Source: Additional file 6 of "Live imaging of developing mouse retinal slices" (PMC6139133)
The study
The authors develop a way to culture 200 µm vibratome slices of early postnatal mouse retina in agarose and film them in cross-section on an inverted confocal microscope. They test it on retinal progenitor cells, whose nuclei move along the apical-basal axis during the cell cycle (interkinetic nuclear migration), and on differentiating neurons.

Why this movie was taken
It is the first test of the method on progenitor nuclei. The slice is from a P0 Fucci reporter mouse. Red is KO2 (nuclei in G1; also kept in post-mitotic neurons, which are brighter than progenitors and were not tracked). Green is AzG (late S and G2, turned off at mitosis). Early S nuclei carry both. Spots and lines are Imaris tracks of single nuclei, with line colour giving time. Z-stacks (14.4 µm, 6 images) every 10 min for 650 min. Scale bar 20 µm. The first frame shows both colours, the last only red with a track; both print 0 min, so the file probably replays the recording with different channels (unsure). Apical and basal sides are not labelled.

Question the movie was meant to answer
How do progenitor nuclei move in the different cell cycle phases?

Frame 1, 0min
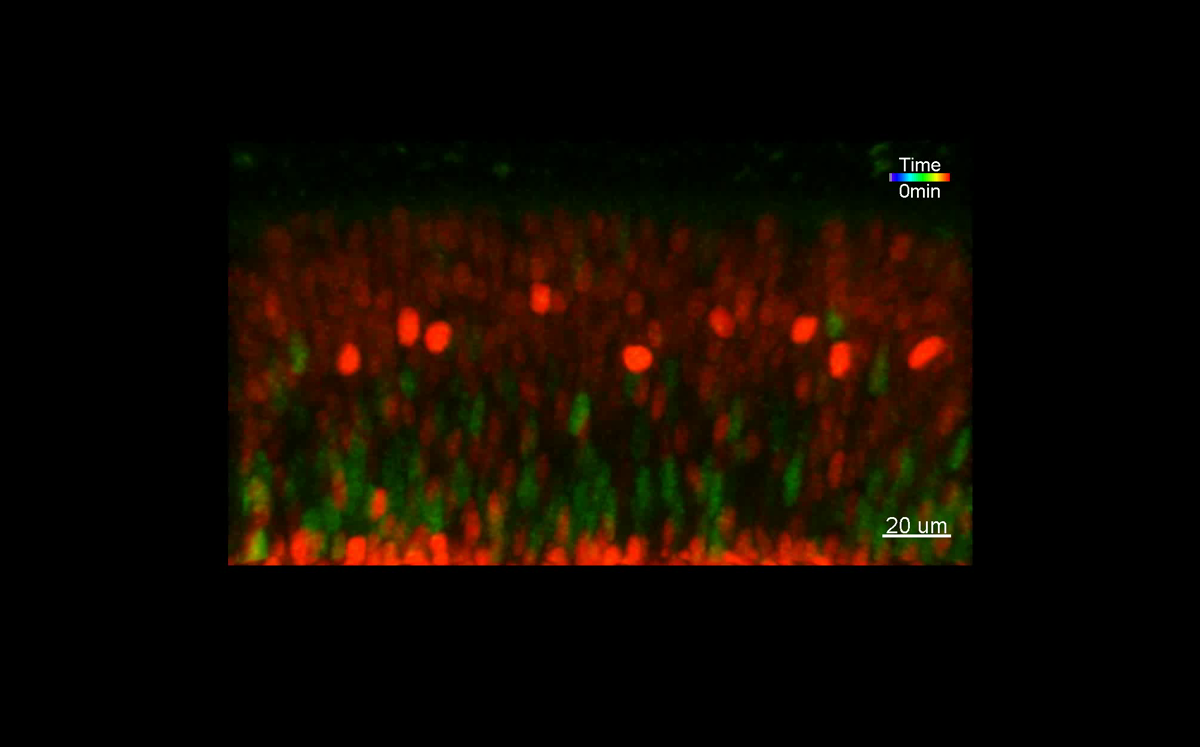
The neonatal mouse retina is still a pseudostratified neuroepithelium. Each progenitor spans it from apical to basal, and its nucleus shifts along that axis with the cell cycle. In vertebrate retina generally, nuclei replicate DNA away from the apical surface, return there in G2 to divide, then move away again in G1. Actomyosin and microtubule motors are implicated, and crowding may contribute. Fucci reports the phase: KO2 accumulates in G1, while AzG marks late S and G2 until its loss at mitosis. Tracking these nuclei asks whether each phase has its own direction, speed and persistence.

At the start, the progenitors are in mixed phases. AzG-positive nuclei, slender and aligned with the radial axis, crowd the deeper half, just above a dense band of bright KO2 nuclei. That band is probably the inner layer of post-mitotic amacrine neurons, which would put the basal side at the bottom and the apical surface along the upper edge. Dim KO2 nuclei packed beneath that edge are probably G1 progenitors mixed with young photoreceptors. The few large, very bright KO2 nuclei in a loose mid-depth row are post-mitotic, perhaps horizontal cells. Scattered AzG nuclei nearer the apical side could be G2 nuclei returning to divide, but one frame cannot show direction.

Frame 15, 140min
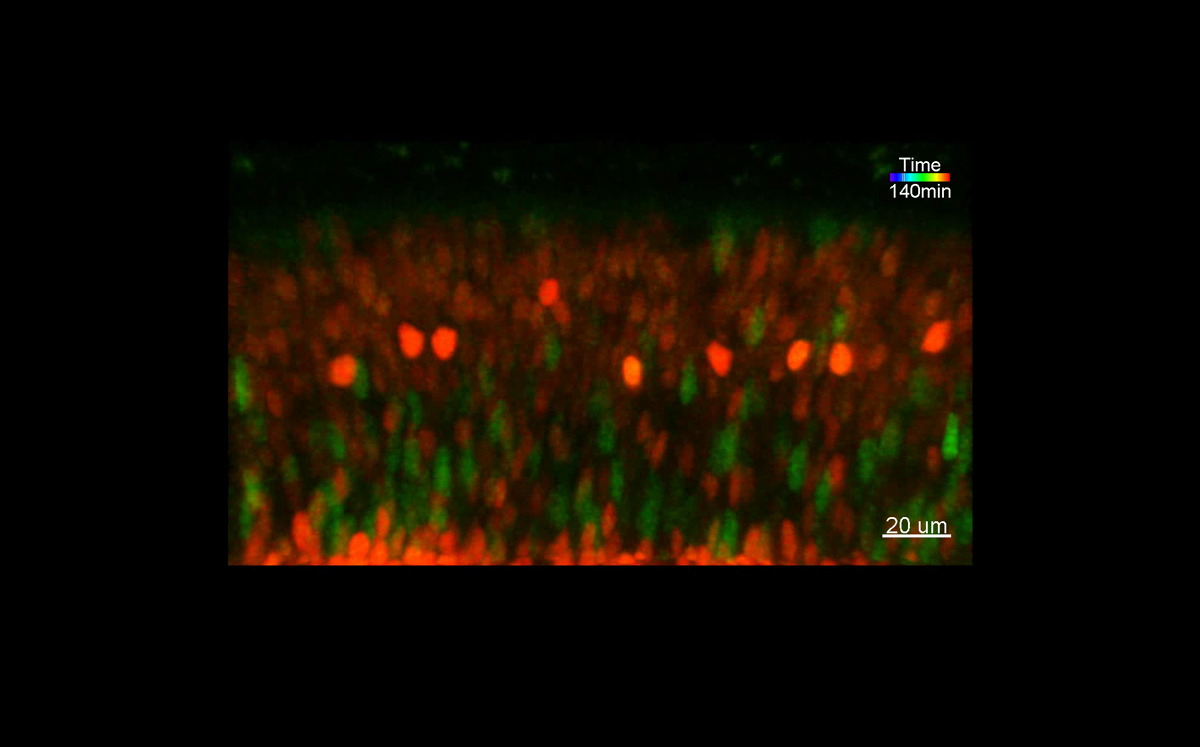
AzG-positive progenitors in late S or G2 are now sending nuclei toward the presumed apical surface, supporting the earlier orientation. One slender AzG nucleus from the deeper half climbs roughly 30 µm to the level of the large KO2 cells, averaging about 0.2 µm/min after an almost static start. That slow-then-directed pattern fits entry into G2, when progenitors actively move the nucleus to its division site; in zebrafish retina this rapid run needs myosin II and not dynein (PMC2791877). AzG alone cannot mark the S/G2 switch. By 140 min, several AzG nuclei lie just beneath the apical edge, where few were at the start; no division is yet resolved.

Neighbouring AzG nuclei barely advance, so movement is not a shift of the whole slice. Dim KO2 nuclei behave differently: one pair drifts roughly 10 µm basally, while others stay or edge apically. These could be G1 progenitors displaced passively or migrating newborn neurons. The large KO2 neurons change shape, and one descends about 10 µm, perhaps a horizontal cell still settling into its layer.

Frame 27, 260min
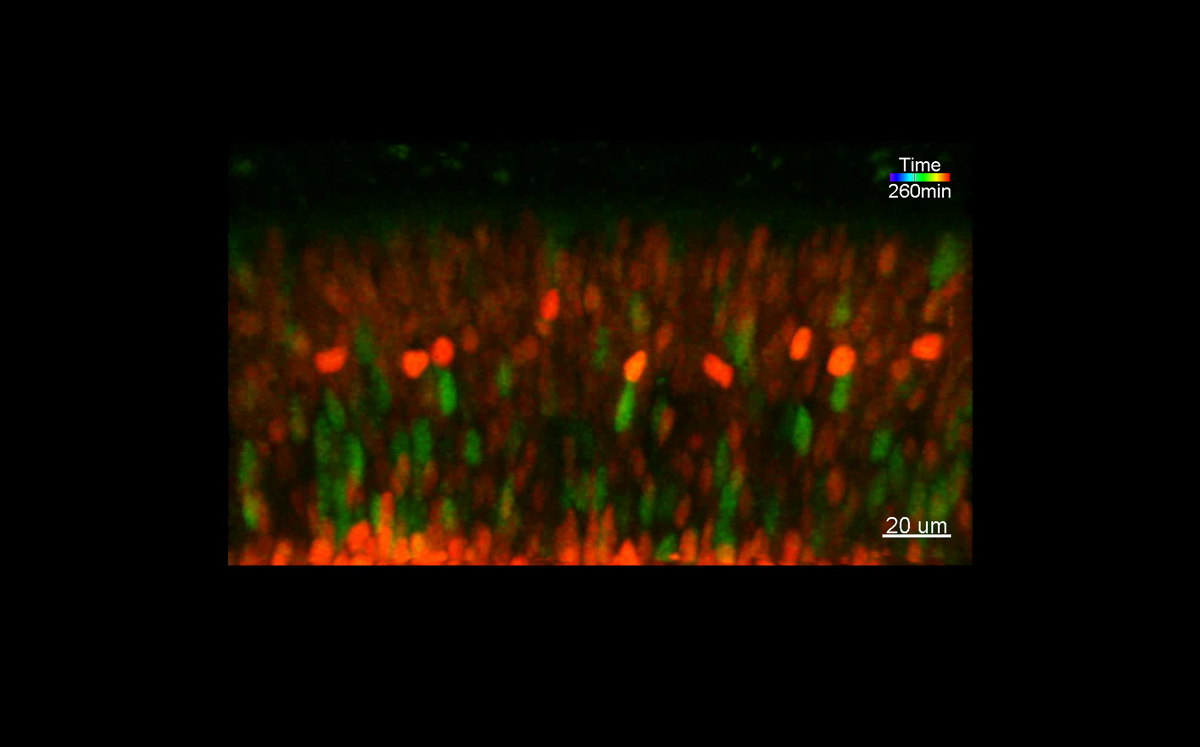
AzG-positive progenitors keep carrying their nuclei apically, but in bursts and pauses. One slender nucleus beneath the paired large KO2 neurons climbs about 18 µm in the first hour (0.3 µm/min), then only about 6 to 8 µm in the second, ending just under one neuron. Another AzG nucleus also rises, then stalls beneath a large KO2 cell. An intermittent G2 force could explain this, as could crowding by neurons in the path; the movie cannot separate them.

The AzG nuclei at the apical edge at 140 min lose most of their signal there by 160. AzG destruction at mitosis would do this, but so could drift out of the imaged volume. At 170 min two compact AzG bodies lie side by side at the same stretch of edge, about 7 µm apart, and fade by 180. They may be freshly separated daughters with leftover AzG, or two nuclei briefly crossing the imaged volume. A broad AzG nucleus now sits near that edge elsewhere, perhaps approaching division.

The large KO2 neurons stay in their row, some flattening sideways. One rises about 7 µm and returns, so they are adjusting position locally rather than migrating steadily, still compatible with horizontal cells.

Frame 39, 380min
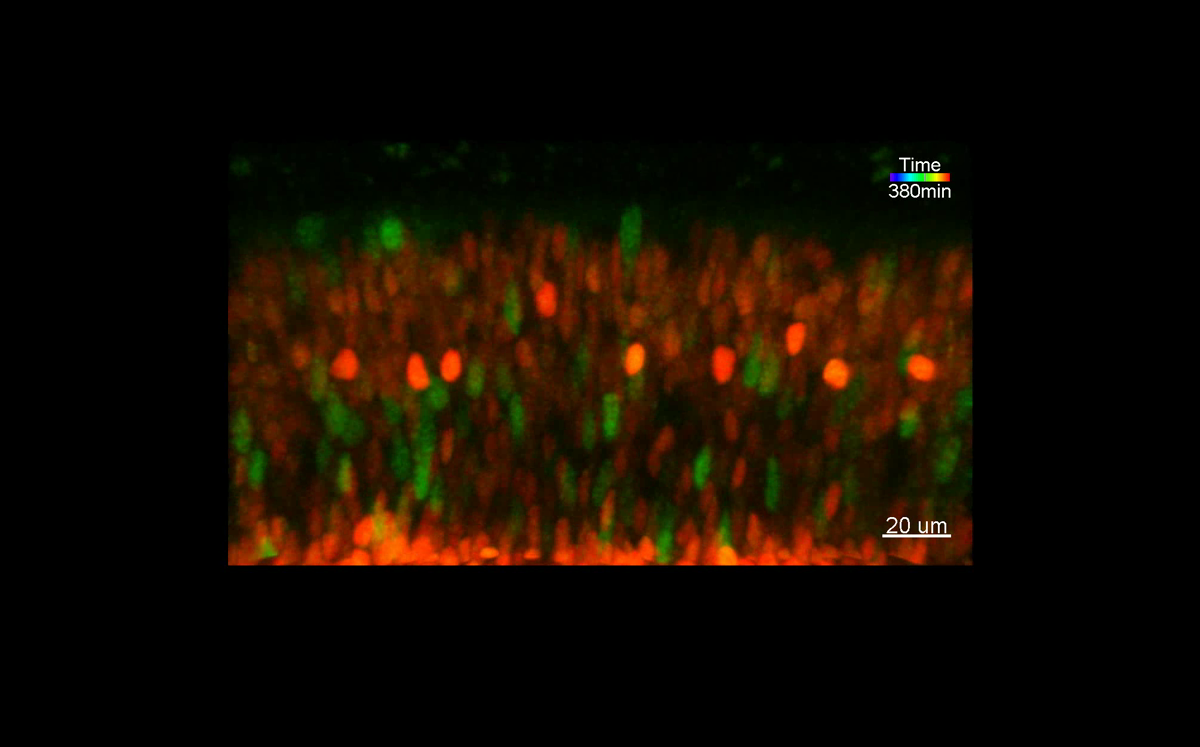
AzG-positive progenitors now break out of their pauses and run to the apical surface, the clearest G2-like behaviour so far. The slender nucleus under the central KO2 neuron creeps until about 300 min, passes the neuron, and covers roughly 25 µm by 340 min (about 0.6 µm/min). It pauses for 10 min, then rises again at 1 µm/min and is at the apical edge by 370 to 380 min, some 50 µm above its start. Two other AzG nuclei lingering beneath large KO2 cells also get past them, more slowly, before I lose them.

Release at different times, while other AzG nuclei deeper down hardly advance, argues for a switch within each cell, probably the onset of an active force in G2. The neurons are at most temporary obstacles, and because depth is projected, the nuclei may simply pass in front or behind.

At the apical edge, a compact, rounded AzG cell appears by 380 min, consistent with rounding for mitosis, though no division is resolved. The large KO2 neurons keep to their row, so this traffic belongs to the progenitors.

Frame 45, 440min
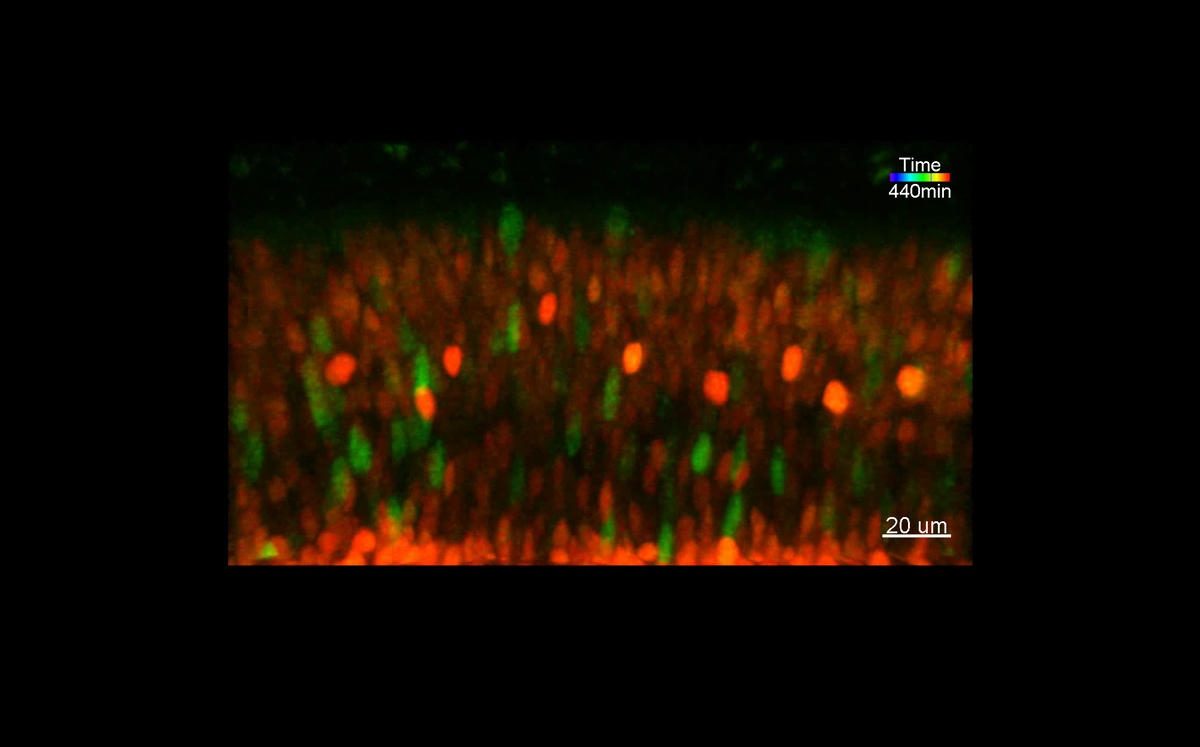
AzG-positive progenitors are now completing the apical end of their cycle: nuclei arrive, round up, and their AzG disappears. Of the cells at the apical edge at 380 min, one is already compact and another rounds by 390 min; both fade to a diffuse haze within 10 to 20 min. Nuclear envelope breakdown followed by AzG destruction at mitosis would explain this sequence better than drift out of the volume, though no daughters are resolved.

Replacements arrive quickly. The AzG nucleus beside the most apical large KO2 neuron climbs about 23 µm to the edge by 430 min (roughly 0.5 µm/min), then stops, suggesting that the run ends at the apical surface. Deeper AzG nuclei hardly advance, perhaps still in S phase.

Another AzG nucleus passes a large KO2 neuron that sinks about 9 µm. Their brief overlap is probably projection, not an early-S cell. Several other large KO2 neurons also descend 4 to 7 µm, so local resettling is as likely as displacement by passing nuclei.

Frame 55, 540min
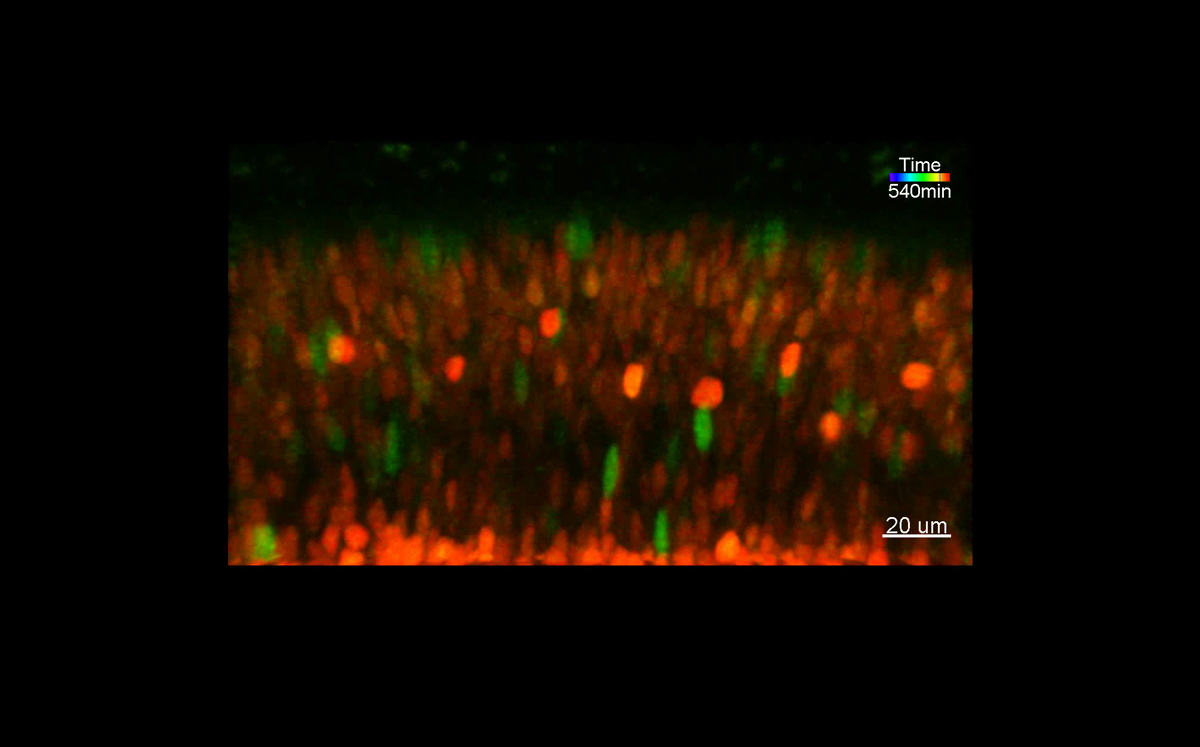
AzG-positive progenitors now make the fastest apical runs so far, while their neighbours keep separate schedules. One nucleus hardly moves until 470 min, then appears to climb nearly 60 µm by 520 min (about 1 µm/min), passing the large KO2 neurons without stopping. A nearby nucleus rises only about 25 µm in 100 min, and a brighter one waits until about 490 min, then gains roughly 7 µm. Such staggered release fits an active G2 force that starts separately in each cell.

Apical turnover continues: the AzG cell at the edge at 440 min is gone by 460, another arrives by 520 and disappears, and a rounded one occupies the edge at 540, consistent with successive mitoses. Deep AzG nuclei are fewer, so departures exceed visible replacement. One deep nucleus looks mixed KO2/AzG around 490 to 510 min, but this is overlap: the rising AzG nucleus passes a slender KO2 nucleus, which lies on its apical side at 450 and is left on its basal side by 530, while the AzG signal itself changes little until then. It therefore says nothing about progress through S phase.

One large KO2 neuron vanishes by 460 min, probably leaving the volume; another sinks about 9 µm.

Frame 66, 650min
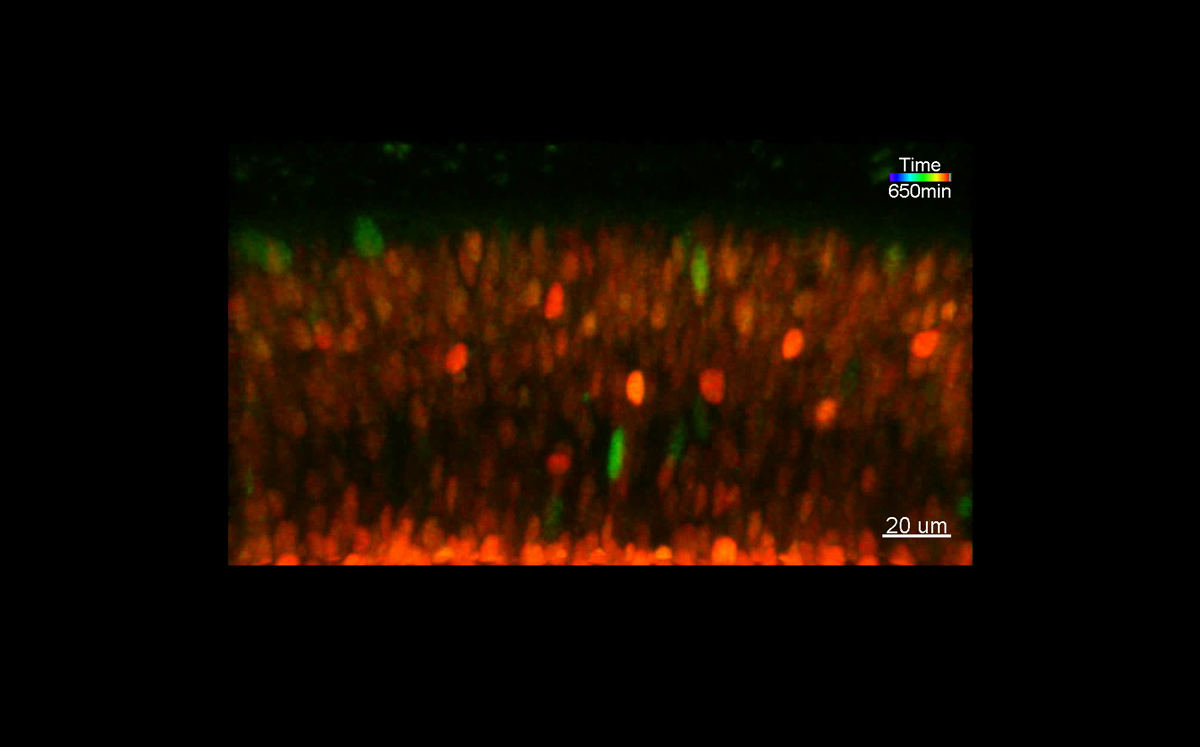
AzG-positive progenitors keep sending nuclei to the apical surface, leaving one bright AzG nucleus in the deeper half. A nucleus starting near the amacrine band climbs about 43 µm from 540 to 630 min (0.5 µm/min). If the AzG nucleus near the apical edge at 650 is the same one, it then sprinted another 34 µm at about 1.7 µm/min, most of it in the last 10 min. Its persistent ascent with late acceleration would mean a stronger force late in G2 or less obstruction near the surface. Meanwhile, the neighbouring nucleus stays nearly still until 610, then gains only a few micrometres, so release remains cell-specific.

On the far side of the field, three more AzG nuclei reach the edge, by 600, 620 and 630 min. One cell is rounded there at 650, probably nearing mitosis; others lose their AzG, although daughters remain unresolved.

One AzG nucleus crosses a large KO2 neuron at 580. The neuron is KO2-only again by 590, confirming that its mixed signal was projection overlap, not early S. The AzG nucleus, well short of the edge at 590, is lost by 600. It may have left the volume or be the dimmer AzG nucleus that appears higher and to one side at 610, so loss of AzG alone does not prove mitosis. Most large neurons stay near their row.

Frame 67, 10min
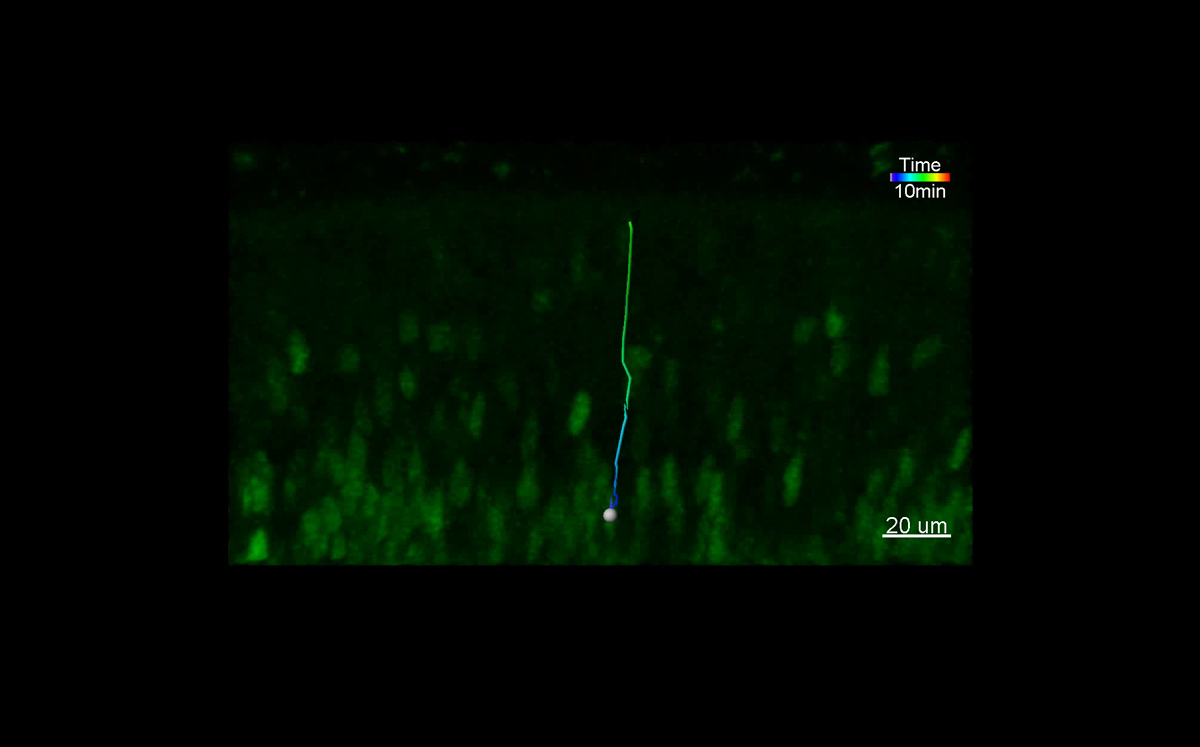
The recording has restarted at 10 min with AzG alone, so the missing KO2 and the "return" of AzG nuclei to the deeper half are not biological changes. Without KO2, late S/G2 progenitors appear to extend down into the level of the presumed amacrine band, where KO2 glare partly hid them, while the apical third is nearly empty. This fits DNA replication far from the division site.

The full Imaris track of one progenitor is already drawn. Its nucleus, now deep in the tissue, will rise about 85 µm to the apical edge while drifting only about 6 µm sideways, as if confined to its radial process. The path jitters at the start and again midway, then makes a long, straight final run of about 40 µm with little colour change, implying rapid movement. Its end colour suggests arrival roughly halfway through the recording. A pause followed by a sprint fits active nuclear transport in G2, although the track cannot say what drives it and AzG cannot time G2 entry.

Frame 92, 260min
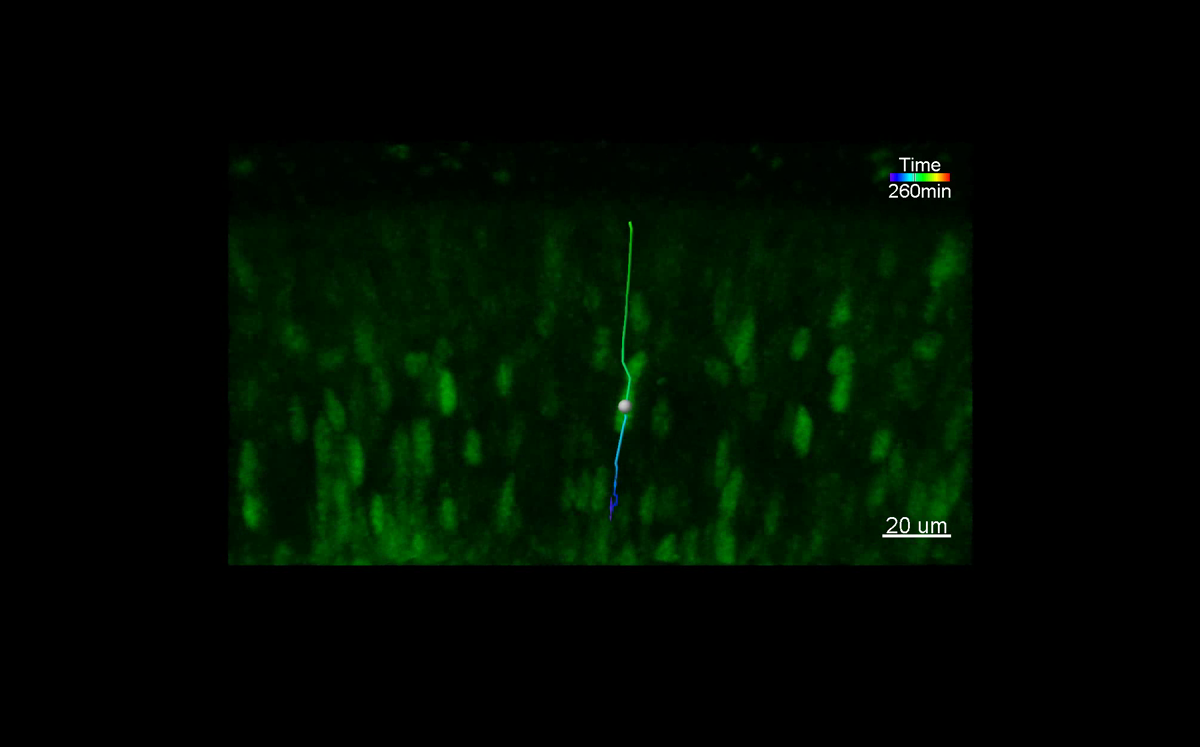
The tracked late S/G2 progenitor carries its nucleus about 32 µm apically in steps rather than at a steady rate. It gains only 3 to 4 µm in the first 80 min, then moves at 0.1 to 0.2 µm/min until 180 min. A 15 µm burst follows (nearly 0.4 µm/min by 220 min) before it slows to about 3 µm in 40 min. Its position and timing suggest it is the slender nucleus I followed earlier beneath the central KO2 neuron, so the pause, burst and slowdown are probably one cell's route into G2.

A second AzG progenitor gains about 30 µm between 130 and 260 min, speeding up from roughly 0.15 to 0.3 µm/min and overtaking an adjacent nucleus that rises only about 15 µm over the whole interval. Such neighbours argue for cell-autonomous force, although crowding may still set the pauses.

Rounded, nearly stationary nuclei persist at the large-neuron level. They may be KO2 bleed-through from those neurons, so signal in this channel alone does not prove S/G2 there.

